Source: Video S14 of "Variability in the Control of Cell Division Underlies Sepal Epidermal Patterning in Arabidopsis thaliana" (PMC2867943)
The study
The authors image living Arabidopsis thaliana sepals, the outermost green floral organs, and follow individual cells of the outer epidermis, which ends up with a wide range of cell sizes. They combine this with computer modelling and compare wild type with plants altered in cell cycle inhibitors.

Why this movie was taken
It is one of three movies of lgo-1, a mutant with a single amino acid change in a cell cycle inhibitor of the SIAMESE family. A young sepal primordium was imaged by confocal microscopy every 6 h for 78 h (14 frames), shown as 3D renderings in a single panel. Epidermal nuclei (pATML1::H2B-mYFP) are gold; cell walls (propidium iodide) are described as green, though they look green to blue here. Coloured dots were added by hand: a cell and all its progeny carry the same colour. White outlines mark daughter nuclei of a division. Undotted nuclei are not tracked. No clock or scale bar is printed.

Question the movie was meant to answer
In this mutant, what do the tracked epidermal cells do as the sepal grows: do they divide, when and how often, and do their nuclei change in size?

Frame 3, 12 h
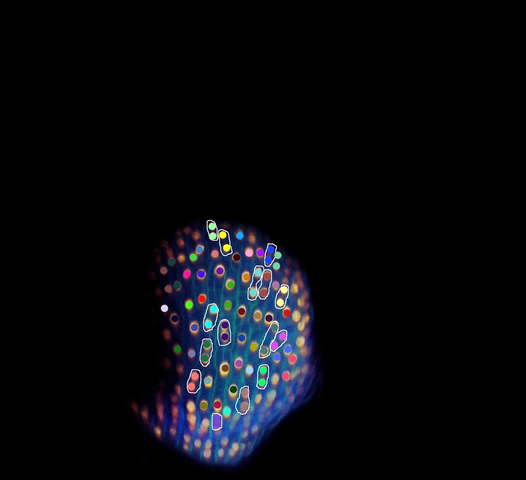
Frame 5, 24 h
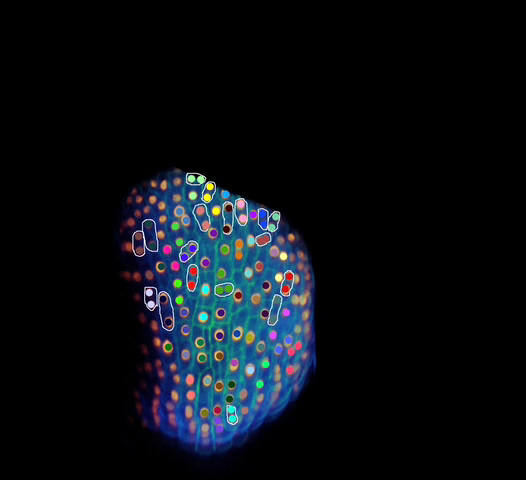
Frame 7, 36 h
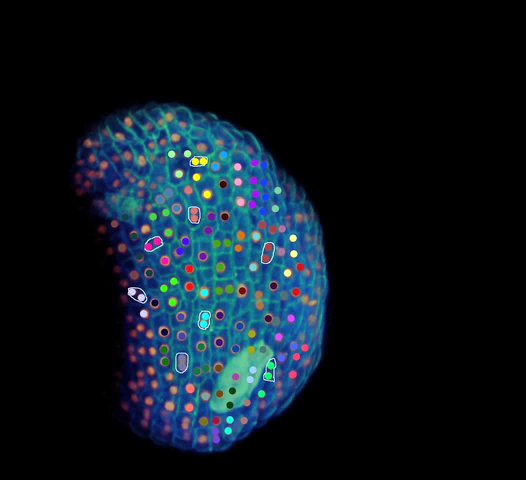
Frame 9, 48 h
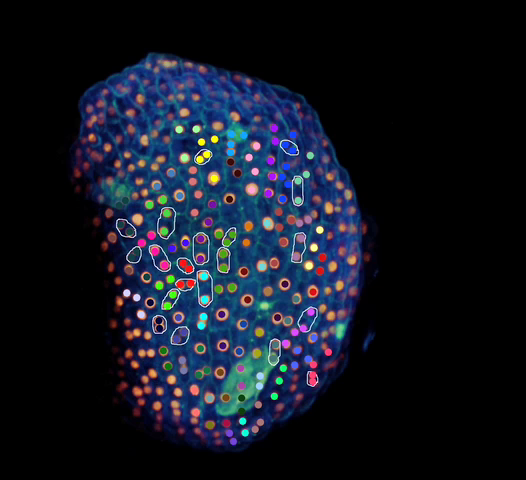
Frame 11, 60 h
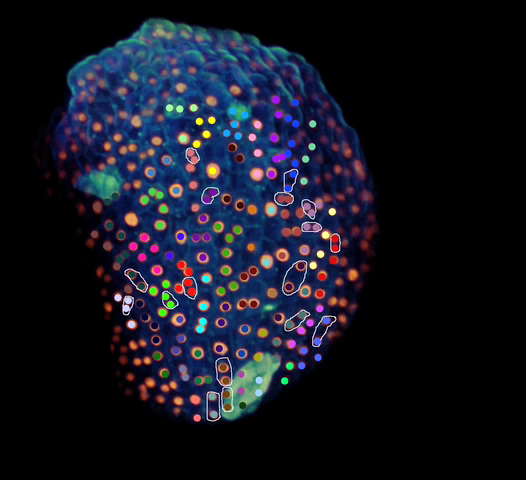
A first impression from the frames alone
Sister cells divide in the same 6 h interval, even after a long wait. Seen: both daughters of a basal division seen by 18 h stay single and are then outlined as two new pairs by 60 h, about 42 h after their birth. Both daughters of a central founder divided by 24 h divide by 48 h, and both daughters of the late mid-sepal founder divided by 42 h divide by 54 h. Two pairs of one flank lineage also appear together by 66 h. Inference: with roughly 10-15% of tracked cells dividing per interval, independent timing should rarely give such matches after a long wait, so sisters may inherit a shared cycle timer, for example CDK inhibitor level, cell size or cyclin content. Shared position could do the same. Counterexamples exist, including the distal large-nucleus cell and its proliferating sister, so only a statistical test can settle it.

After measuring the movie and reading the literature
Sister sepal cells rarely divide in step
In this mutant sepal 6 of 142 tracked sister pairs (6 of the 38 in which both cells divided) divided again within the same 6 h, about as many as chance predicts, so the movie gives no evidence of a shared inherited timer, although two other sepals show a small excess.

Tests that came out mixed or could not be run come first. Pooled over three sepals, sisters match more than same-age cells do (19 of 223 pairs against 11.2, p=0.01), and 8 of 12 position-control settings keep p below 0.05. Cell size at birth, inhibitor level and 3D position could not be measured, so no mechanism is tested.

The first reader saw sisters in an lgo-1 sepal dividing in the same 6 h frame, sometimes long after birth, and suggested an inherited timer. Three of four examples are right. The brown pair, seen by 18 h, stays undivided until both cells appear as new pairs at 60 h; the red pair goes from 24 to 48 h; the dark-red pair from 42 to 54 h. The two magenta-pink pairs at 66 h are cousins.

Are matches more common than expected in this movie? I read the coloured tree by eye, 142 sister pairs, and checked counts with a tracker. Both sisters divided in 38 pairs, in the same interval in 6. Re-pairing cells born in the same frame gives 5.8; for waits of at least 18 h, 3 against 3.3. Sister cycle lengths correlate at 0.12, within noise. Forced matching in a tenth of dividing pairs would be detected 77% of the time. In 48 pairs only one sister divided. A cruder per-cell comparison leans the other way, 0.13 against 0.10 for nearby non-sisters, and 0.19 against 0.11 for waits of at least 24 h.

Scored in part, another lgo-1 movie (S13) gives 7 matches in 43 pairs against 3.5, and a wild-type movie (S3) 6 in 38 against 2.1. With three height zones and the same birth frame the pooled excess shrinks to 19 against 16.8; with coarser birth bins it persists. Position explains part; a weak sister similarity in those sepals remains possible.

The source paper calls divisions asynchronous, cites divergent sisters and samples cycle times from a distribution. Its Fig S1A also shows one sister pair dividing together, and Fig 5G shows simultaneous lgo-1 pairs. In the shoot meristem 46 of 182 sister pairs were synchronous, and those were closer in birth size. A minority of matches among mostly asynchronous sisters is therefore ordinary. The examples stand; the timer does not follow from this movie.

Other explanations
Shared position (about 50% as a contributor to the pooled excess). For: with 3 or 4 height zones and the same birth frame the pooled excess is 19 vs 16.8 (p=0.27) or 16.0 (p=0.21). Against: 8 of 12 zone/birth-bin settings still give pooled p<0.05 (e.g. 3 zones, 3-frame birth bins, p=0.02), and sisters match more than the ten same-age non-sisters nearest in height: S3 12/32 (0.38 vs 0.18), S13 14/43 (0.33 vs 0.17), S14 12/92 (0.13 vs 0.10). Founder height only; left-right position not controlled; fine strata partly re-pair true sisters, and coarse birth bins mix ages.

Weak inherited similarity such as equal size at birth (about 25-30% in S3 or S13, about 15% in S14): fits the excess in two movies and the meristem precedent. Size and inhibitor level were not measured. Mechanism untested.

Annotation or linking error (about 10% for any one match): sky's first division has no outline, blue's second is ambiguous, tan goes from two dots to one. Named cases have clear outlines. One unblinded reader.

Imaging-driven bursts: affect non-sisters too and are in the null.

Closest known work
Nearest, passages opened: PMC5414177, Arabidopsis shoot meristem central zone, 182 sister pairs tracked through a full cycle: 46 divided synchronously (paper says 23%), 125 asynchronously, up to 48 h apart; synchronous sisters were closer in birth size, and the larger usually divided first. Same: a minority of sisters match, most do not. Differs: meristem, not lgo-1 sepal; here 6 of 38 both-dividing pairs (16%), size unmeasured. Left as new: only the count for this tissue and mutant.
PMC2867943 (source, opened): states asynchrony.
PMC7018508 (search abstract only): inherited size and cycle speed correlate mammalian lineage trees.
PMC10680605 (search abstract only): lgo sepals, growth robustness; no sister timing in the part shown.

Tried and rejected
Fully automatic tracking (dark, dim and merged dots failed). Automatic outline filling (found a minority). Counting any two outlined pairs of one colour as sisters (magenta-pink are cousins). Long waits only: no excess in S14 re-pairing. Reading pooled p=0.01 as a timer: position control is inconsistent. Not possible here: sister size at birth, 3D position, shorter sampling, blind second reader.

